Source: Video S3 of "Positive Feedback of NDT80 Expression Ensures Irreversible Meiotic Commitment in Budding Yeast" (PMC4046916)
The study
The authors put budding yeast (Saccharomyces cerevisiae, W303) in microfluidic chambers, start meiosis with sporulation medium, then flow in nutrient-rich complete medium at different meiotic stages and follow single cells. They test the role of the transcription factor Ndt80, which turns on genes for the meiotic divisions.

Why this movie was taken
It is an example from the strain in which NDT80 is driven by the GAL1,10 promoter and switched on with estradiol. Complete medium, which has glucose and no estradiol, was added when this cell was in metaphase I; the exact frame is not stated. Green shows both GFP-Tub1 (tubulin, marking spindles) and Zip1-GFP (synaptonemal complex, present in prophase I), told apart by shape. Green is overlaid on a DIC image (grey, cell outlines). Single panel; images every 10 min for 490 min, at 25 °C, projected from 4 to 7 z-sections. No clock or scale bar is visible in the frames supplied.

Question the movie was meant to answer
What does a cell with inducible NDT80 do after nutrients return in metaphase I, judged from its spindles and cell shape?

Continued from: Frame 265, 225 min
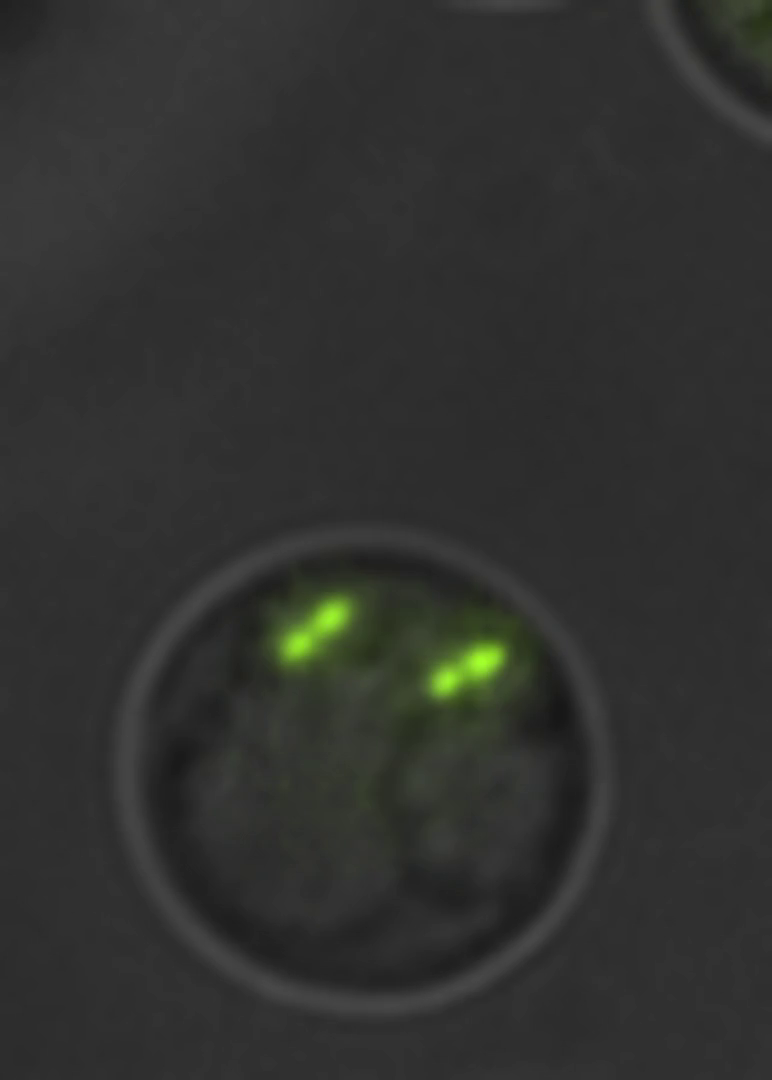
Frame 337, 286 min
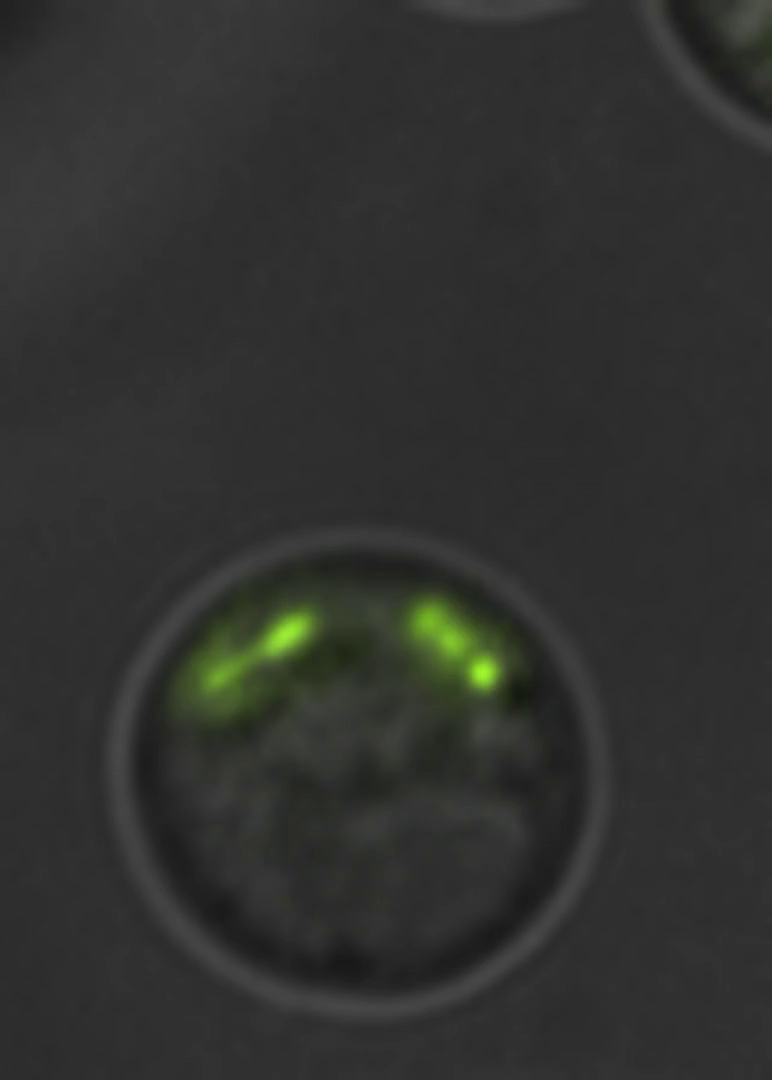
The cell is still in metaphase II, but its two spindles have become stretched. Until 255 min both GFP-Tub1 spindles stay mostly short, with paired bright ends that tilt in and out of view. From 265 min they look longer, and one reaches about 1.7 times its length at 225 min, roughly a third of the cell's diameter. Because the extra length persists over three frames, tilt alone is a weaker explanation.

This is not a full anaphase: the anaphase I spindle crossed most of the cell within about 10 min, whereas these show no further sustained gain after 276 min. The thinner, dimmer stretches between bright ends fit kinetochore microtubules clustered at the poles and a few interpolar ones bridging the gap. Sister cohesin probably still resists the pull, although an anaphase II that began and stalled cannot be excluded.

A haze returns around the spindles, most likely unpolymerised tubulin or an out-of-focus pole; Zip1-GFP reappearing is less likely but cannot be excluded. The smooth vacuole-like interior becomes more mottled, from reorganisation or refocusing. The cell remains unbudded, with no visible spores.

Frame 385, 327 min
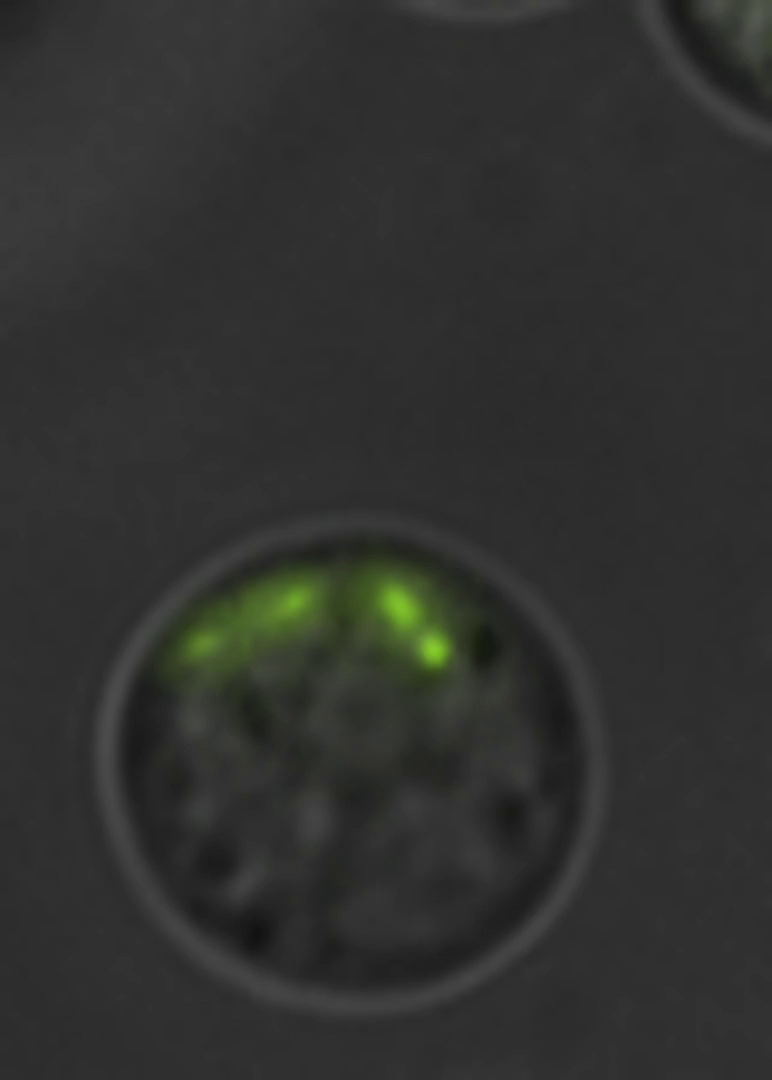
The cell is held in a prolonged metaphase II; its two stretched spindles have stayed at about the same length for roughly an hour. Anaphase I extended a spindle across most of the cell in about 10 min, and in a companion movie of a committed cell both meiosis II spindles did the same after about an hour of metaphase II, so this cell has overstayed. If complete medium has shut off NDT80, the products it made earlier, including cyclins and APC/C regulators, may be running too low to finish this division, but that is a guess.

GFP-Tub1 in one lobe changes from a continuous bar to a dimmer one with faint ends and a hazy middle by 327 min, which could be early disassembly or defocus. The other keeps a bright pole beside a short bar.

The gap between the lobes narrows, perhaps by nuclear recoil or cell rolling. Dark granules become clearer in the cytoplasm, but no bud or spore has formed.

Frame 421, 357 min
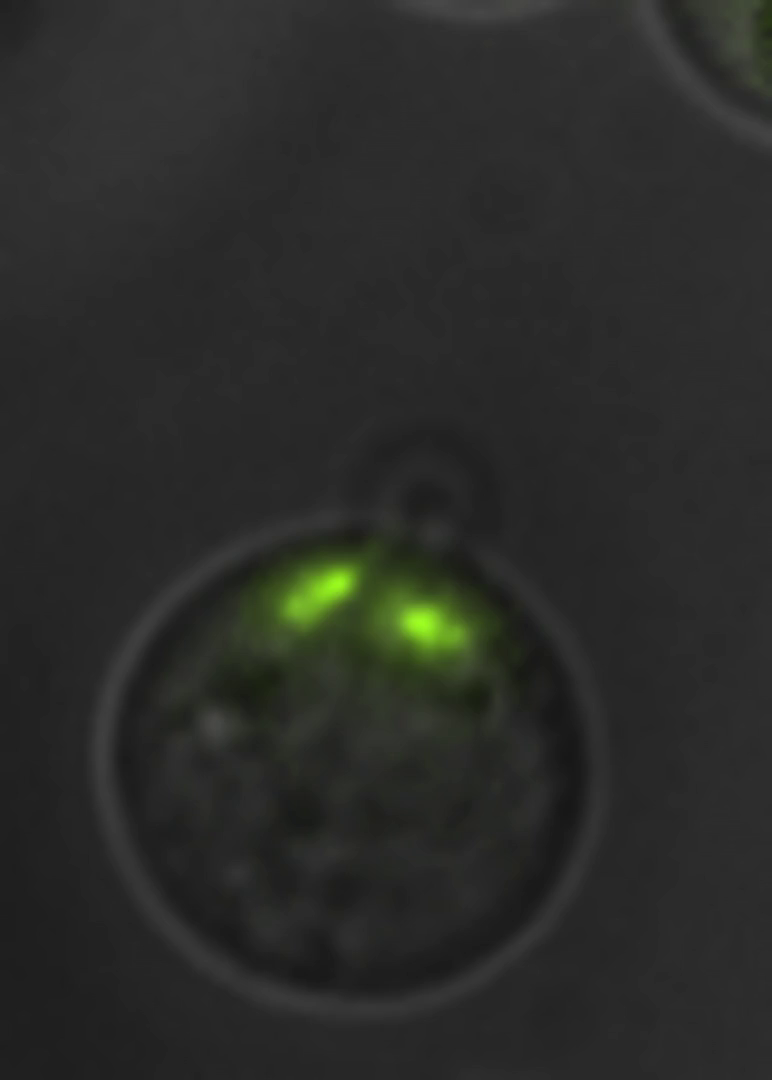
The cell has left the meiotic programme and returned to mitotic-type growth by budding, without visibly completing meiosis II. Its outline is interrupted at one site at 337 min, a slight bulge forms there at 347 min, and a distinct small bud stands there by 357 min, the first clear sign that it is responding to nutrients. In vegetative yeast, G1 cyclin–CDK activity and Cdc42 polarise actin and secretion to build a bud, so the same machinery has probably switched on here.

Just before the bulge, both meiosis II spindles shorten instead of entering anaphase: the stretched GFP-Tub1 bars of 327 min are compact and bright by 337 min, and one loses about half its length. One resolves into two foci at 347 min and is a bar again at 357 min, so both still look bipolar. A companion cell with labelled poles, fed in metaphase I, likewise shortens its stretched spindle before budding. Failing Ndt80 output remains a plausible cause.

The two lobes also move closer together beneath the bud. A faint strand reaching toward it may be an astral microtubule, which could help draw nuclei there, but they were already nearby. The bud appears to share a cell with two nuclear lobes.

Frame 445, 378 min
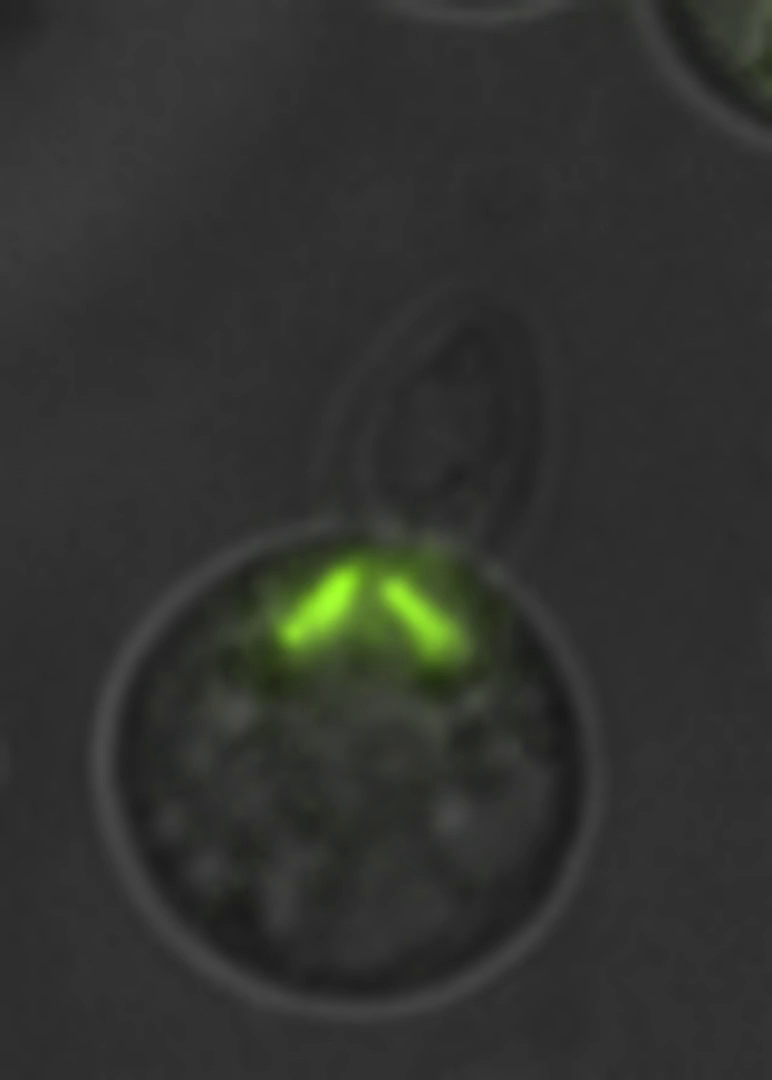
The cell is now firmly committed to budding, and its growth is strongly polarised. In about 20 min the bud goes from a small knob to a tapered, elongated projection roughly half the mother's diameter long, while the mother barely changes size. That shape fits secretion focused at the bud tip by Cdc42 and actin cables. In vegetative yeast, Clb–CDK later spreads growth over the whole bud, so a delayed switch may explain the elongation.

Both spindles persist as short, bright GFP-Tub1 bars, with no anaphase II and no disassembly between frames. The cell has therefore probably carried its meiosis II spindles into the budding cycle, whereas a normal mitotic cell buds before its short spindle forms.

One spindle swings between frames, and each now has one pole near the bud neck. Astral microtubules, through Kar9 or dynein, may be orienting both toward the same bud, although tilt could contribute. Neither spindle has entered it.

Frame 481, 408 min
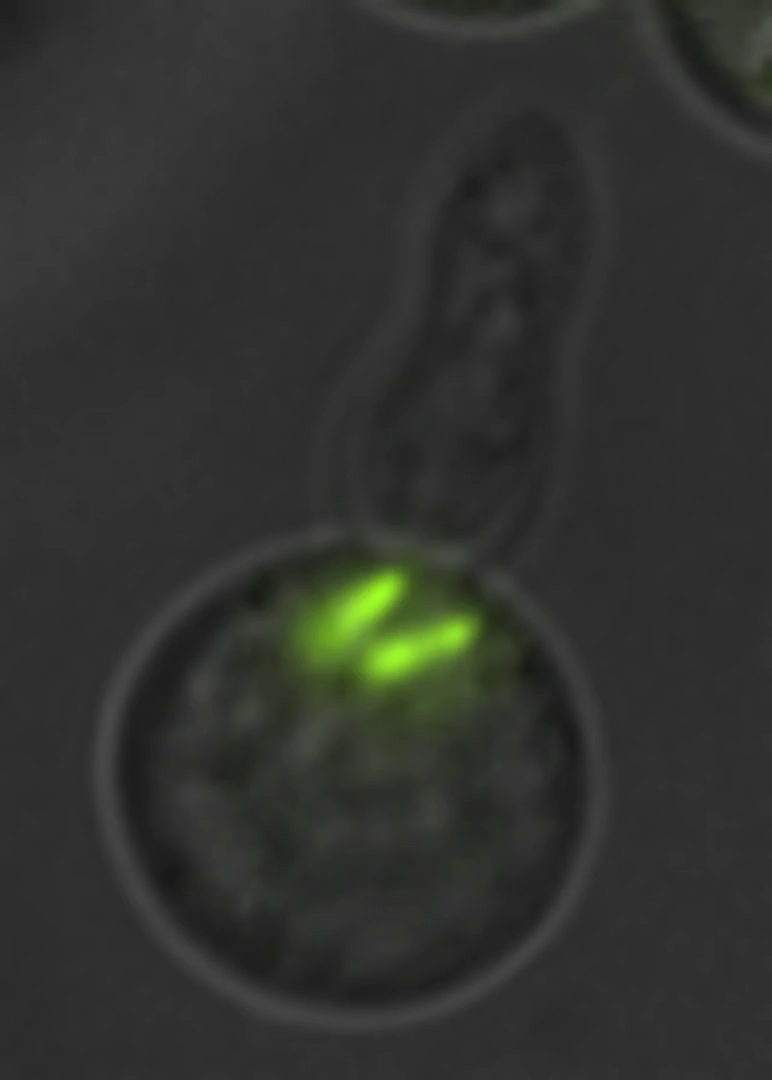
The cell keeps pouring growth into its bud while both spindles remain at metaphase length. The bud nearly doubles in length, approaching the mother's diameter, but hardly widens at its base, so secretion is still focused at the tip. It lengthens less in the last 10 min than before, although the faint tip makes that uncertain. In vegetative yeast, low Clb2–CDK activity, for example under Swe1 inhibition, prolongs tip growth and delays anaphase; a similar state could explain both features here.

Both GFP-Tub1 spindles stay short. Paired bright foci with a dimmer bridge show that they are still bipolar, as in metaphase, so sister separation is not evident.

The spindles swing repeatedly: one lies across the neck axis at 388 and 398 min, then by 408 min both are close together, nearly parallel and angled toward the neck. The orientation I suggested at 378 min was therefore not stable. Astral microtubules may be pulling both toward the bud, but neither has entered it.

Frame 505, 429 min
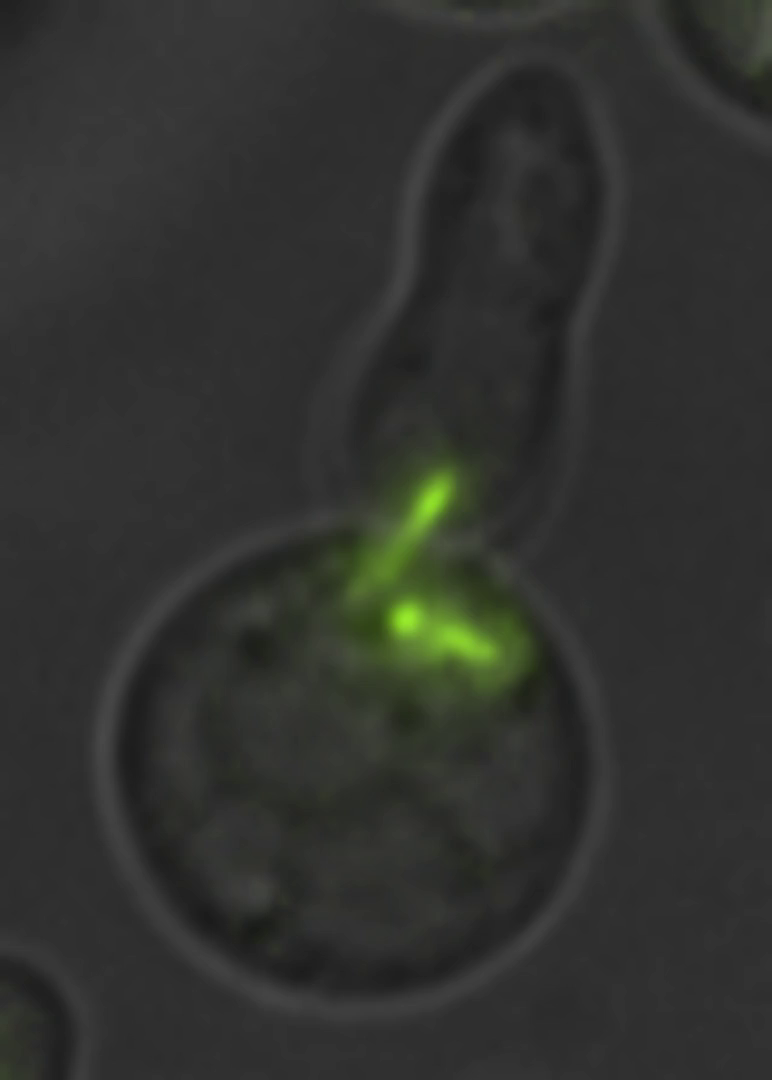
The cell has now threaded one of its two spindles into the bud, so a spindle built for meiosis II is being used like a mitotic one. At 419 min both GFP-Tub1 spindles still have two bright poles around a dim centre, and one already points at the neck. By 429 min that spindle spans the neck, with its leading pole in the bud base. In vegetative yeast, dynein anchored at the bud cortex pulls on astral microtubules to insert the spindle this way, and probably does so here.

The inserted spindle is also about a quarter longer and thinner toward its mother-side end. That could be the start of anaphase, but tilt or defocus could contribute, so sister separation is not yet established.

The other spindle stays short in the mother and swings across the neck axis, so the two lobes are no longer behaving alike. Perhaps only one has won the pull toward the bud. The bud extends slightly further at its tip.

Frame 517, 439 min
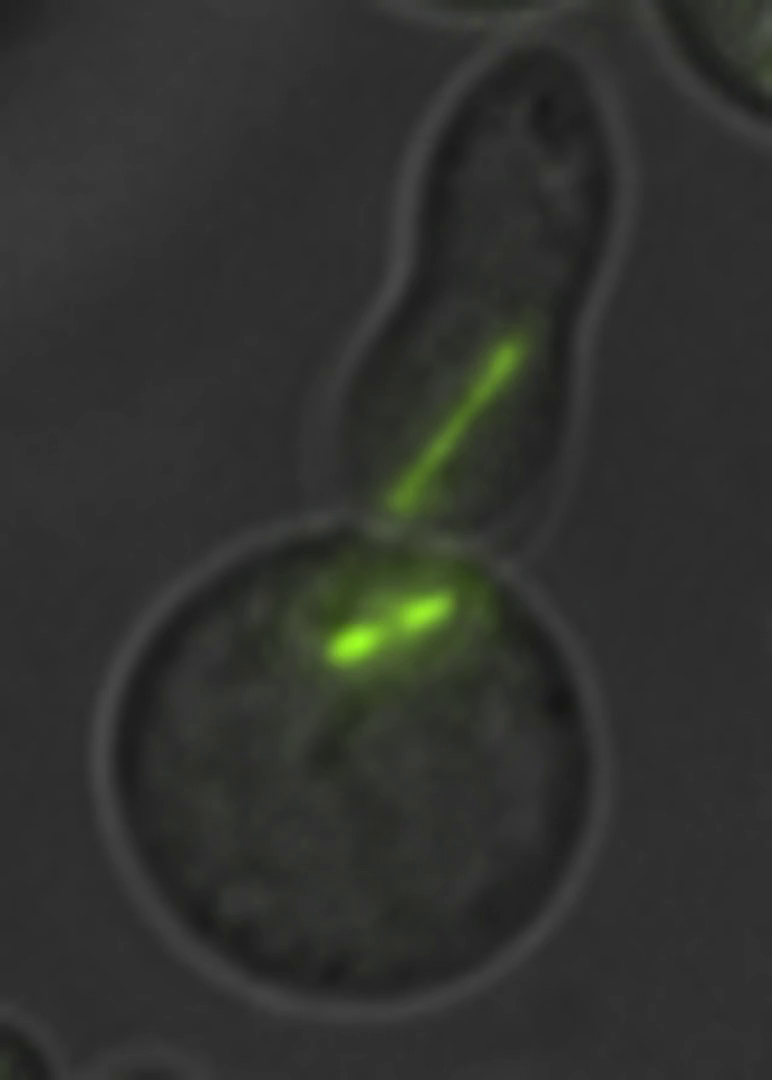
The cell has pulled one whole spindle through the neck, and that spindle is now probably in anaphase. Both its poles lie inside the bud, so each set of chromosomes it separates would stay there unless one pole moves back. Vegetative spindles normally keep one pole in the mother, so cortical dynein has probably overpulled here, perhaps because no opposing pull held the mother-side pole.

The GFP-Tub1 bar has lengthened by about another third and become uniformly thin and dim, losing the thick half-spindles of metaphase. That strengthens the anaphase reading left open at 429 min, although the extension is still modest.

The mother's spindle remains short, with two bright halves and a dim gap, as in metaphase. The two are therefore out of step in one cytoplasm. Local checkpoint signalling or unequal cohesin loss could explain this, but both are guesses.

The bud grows little, and no division is visible.

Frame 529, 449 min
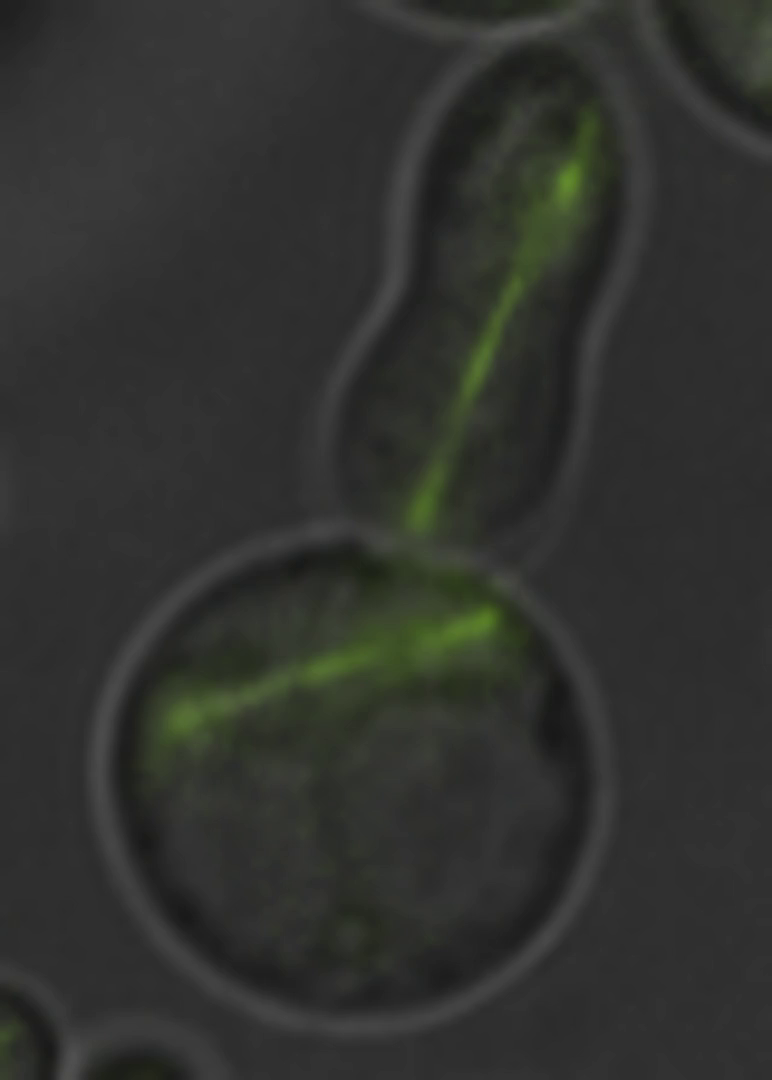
The cell is now driving both spindles through anaphase, releasing the division that had stalled since metaphase II. The mother's short, thick GFP-Tub1 spindle stretches about 2.5-fold into a thin array across most of the mother, while the bud's spindle nearly doubles in length. This speed matches anaphase I and confirms the bud anaphase suspected at 439 min. The mother's spindle started later, by up to about one frame interval. In binucleate yeast zygotes, two spindles sharing one cytoplasm also enter anaphase at different times, because spindle checkpoint signals stay inside each nucleus (PMC6602339), so separase was probably freed separately in each nucleus here.

The bud's spindle keeps one pole just inside the neck as the other moves toward the tip. A faint strand beyond that far pole is probably an astral microtubule. The mother's spindle lies across the neck axis, with neither pole in the bud. If this holds, mother and bud would each receive two chromosome sets, probably separated sisters, though chromosomes are unlabelled and a new round of DNA replication cannot be excluded.

The bud scarcely grows, and neither spindle has clearly disassembled.

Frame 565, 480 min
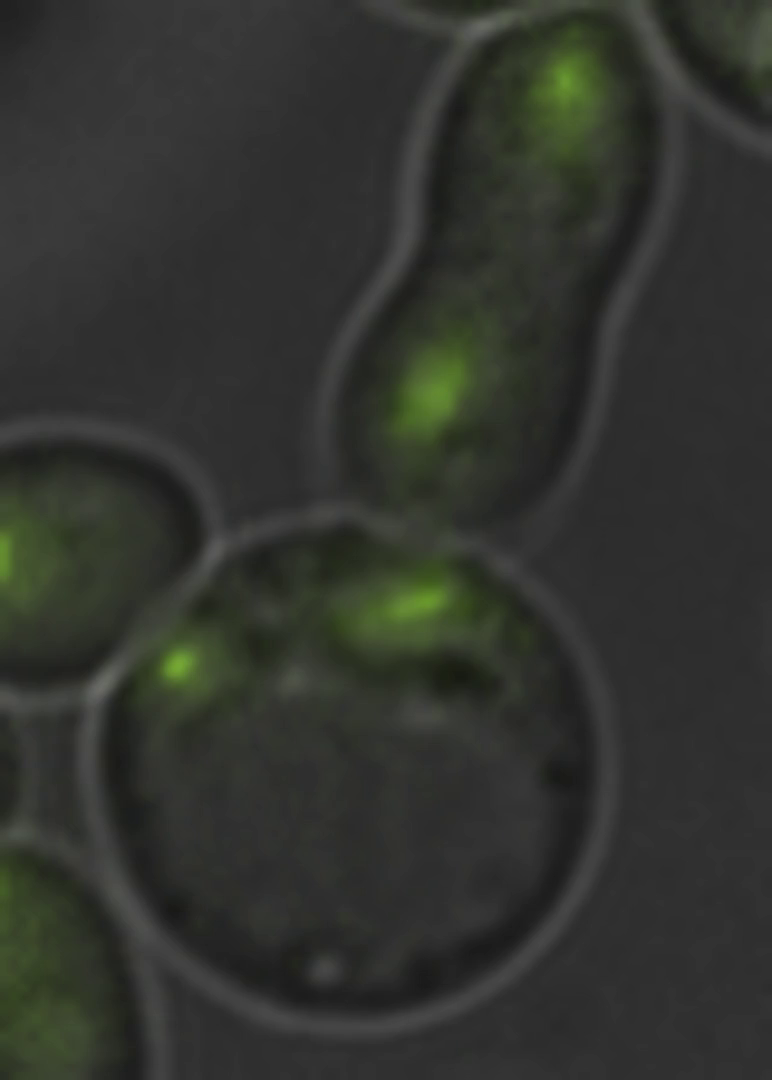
The cell has finished both anaphases and taken its spindles apart, leaving probably four nuclei: two in the mother and two in the bud. The mother's GFP-Tub1 spindle goes first, leaving two separate arrays by 459 min, while a thin, curved midzone still spans the bud. That last link is gone by 470 min. Cdk inactivation and Cdc14 release probably drive this, as in vegetative mitotic exit, though the bud's spindle started anaphase first yet disassembled last.

Short foci or bars then persist within the hazy patches, probably microtubules on single spindle poles, although the bar near the neck could be an early new spindle. The bud's neck-side nucleus and the mother's nearer one drift inward, perhaps recoiling once no spindle props them apart.

Four nuclei would normally be packaged into spores, but no spore walls are visible, so meiotic-type products have been split by budding. Cytokinesis itself cannot be confirmed, because a closed neck is not resolved.

